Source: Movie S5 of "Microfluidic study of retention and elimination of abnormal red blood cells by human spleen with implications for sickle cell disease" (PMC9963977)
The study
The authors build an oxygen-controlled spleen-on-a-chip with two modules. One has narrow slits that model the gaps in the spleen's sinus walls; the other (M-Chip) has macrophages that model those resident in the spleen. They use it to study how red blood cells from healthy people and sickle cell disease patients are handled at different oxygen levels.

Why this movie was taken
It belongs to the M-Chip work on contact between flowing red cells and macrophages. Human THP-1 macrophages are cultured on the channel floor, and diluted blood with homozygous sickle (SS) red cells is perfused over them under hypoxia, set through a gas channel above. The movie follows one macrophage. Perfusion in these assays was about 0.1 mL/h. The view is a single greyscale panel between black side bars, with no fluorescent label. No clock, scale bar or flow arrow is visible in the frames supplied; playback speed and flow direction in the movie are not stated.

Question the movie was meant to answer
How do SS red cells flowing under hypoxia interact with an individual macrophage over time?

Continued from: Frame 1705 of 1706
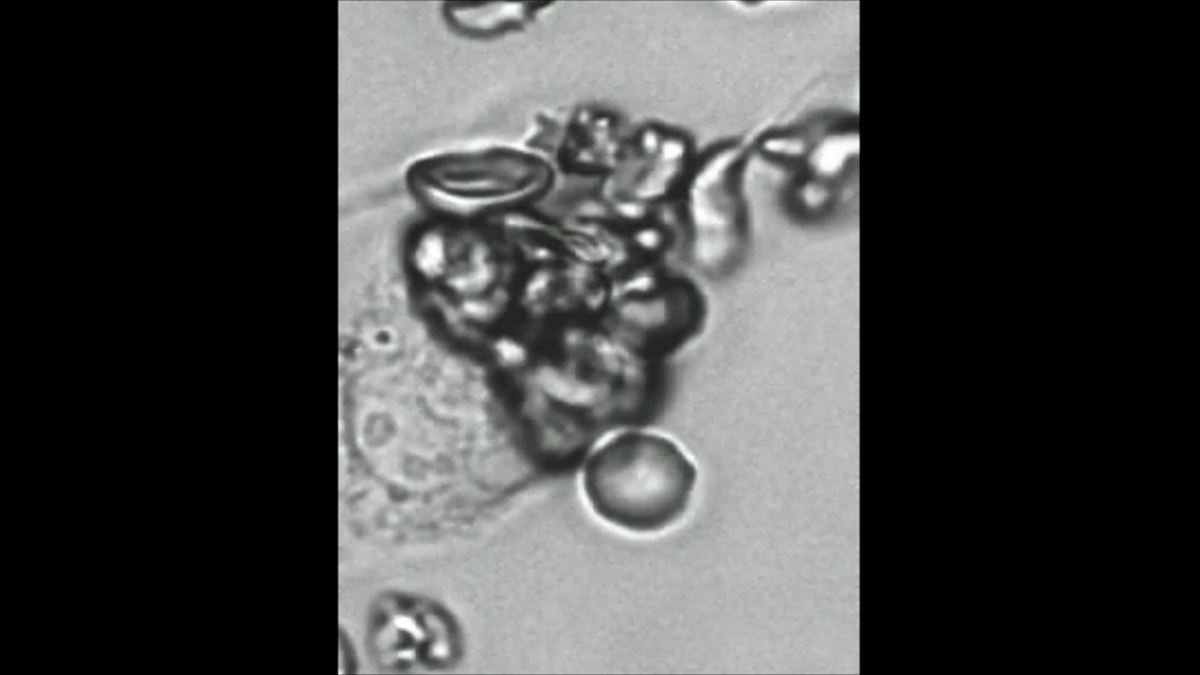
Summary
The macrophage acts as an anchor, and the red cells it holds become a surface that stops others. At frame 1 it touches one compact SS cell at its free edge; by frame 137 that cell has stayed while others pass, so it is probably adherent. A crescent-shaped cell is retained by frame 285, and a jammed cluster of angular cells has formed by frame 453. It grows through frame 789, although most contacts fail. By frame 1057 a projecting outer arm has come off whole and left the core. Accumulation pauses around frames 1057–1193, when an outlying captive catches one dense cell and apparently loses it again. Growth resumes by frame 1409, as a clump leaves several cells at the cluster and a chain forms on the outer side. At frame 1705 the mass is far larger than at frame 453.

Receptor bonds to the macrophage probably hold the base, while stiffness from haemoglobin S polymer, jamming and red cell-to-red cell adhesion may hold the rest. Free cells near the floor pass several times more slowly after about frame 1540 than before frame 1330, so most growth came in faster traffic and late persistence is the weaker test. The macrophage stays spread. Times are frame numbers, because playback speed is unknown.

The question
Partly answered. Under hypoxia, SS cells meet this macrophage in three ways: most pass or touch briefly (frames 137–141, 841), some creep, drag or turn before leaving (789–841, 1409–1625), and a few stay and build a cluster (285, 453, 609, 1409, 1705). Captives remain sharply outlined with no evident engulfing cup, so capture clearly outpaces any visible uptake. The study's movies of uptake under hypoxia, sped up 64×, do show macrophage membrane working around a red cell, so this recording may simply be too short; the crowded mass could also hide uptake. The movie follows one macrophage, with no oxygenated or healthy-cell comparison and no label, so it cannot show that hypoxia causes the retention, or which molecules form the bonds. Related chip work found that hypoxic SS cells resist detachment from macrophages at higher flow than oxygenated ones [PMC10752522].

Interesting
1. Captives seem to recruit passing cells (frames 453, 609, 1409). One macrophage might thus retain more cells than its own surface could bind, perhaps promoting splenic congestion; related experiments and simulations support such capture by adherent clusters [PMC10752522]. Fairly confident about growth at the cluster, less about mechanism. Test: block red-cell adhesion or polymerisation separately, and compare attachment to bare macrophages, clusters and rigid beads.

2. Collisions remodel the cluster. Several captives changed shape together when a clump arrived just before frame 609, and angular forms then persisted (649); an outer arm was later lost while the core held (1057). Knocks may pack the base tighter while flow trims what projects. Moderately confident about repacking; whether captives also sickle in place is open. Test: image isolated captives and clusters in three dimensions with polarisation contrast while stepping the flow, then reoxygenate.

3. Smooth discs share the stream with spiky cells (frames 1193, 1705), and a target-like cell without obvious sickling was held (609), while sickled and ridged ones slid away (841–1057, 1409–1625). Surface ligands may therefore matter as much as shape, although simulations rank sickle and granular cells as best retained [PMC10752522]. Confident about the diversity, moderately about the inference. Test: label phosphatidylserine, bound antibody, CD47 and fetal haemoglobin, then compare retained with escaping cells.

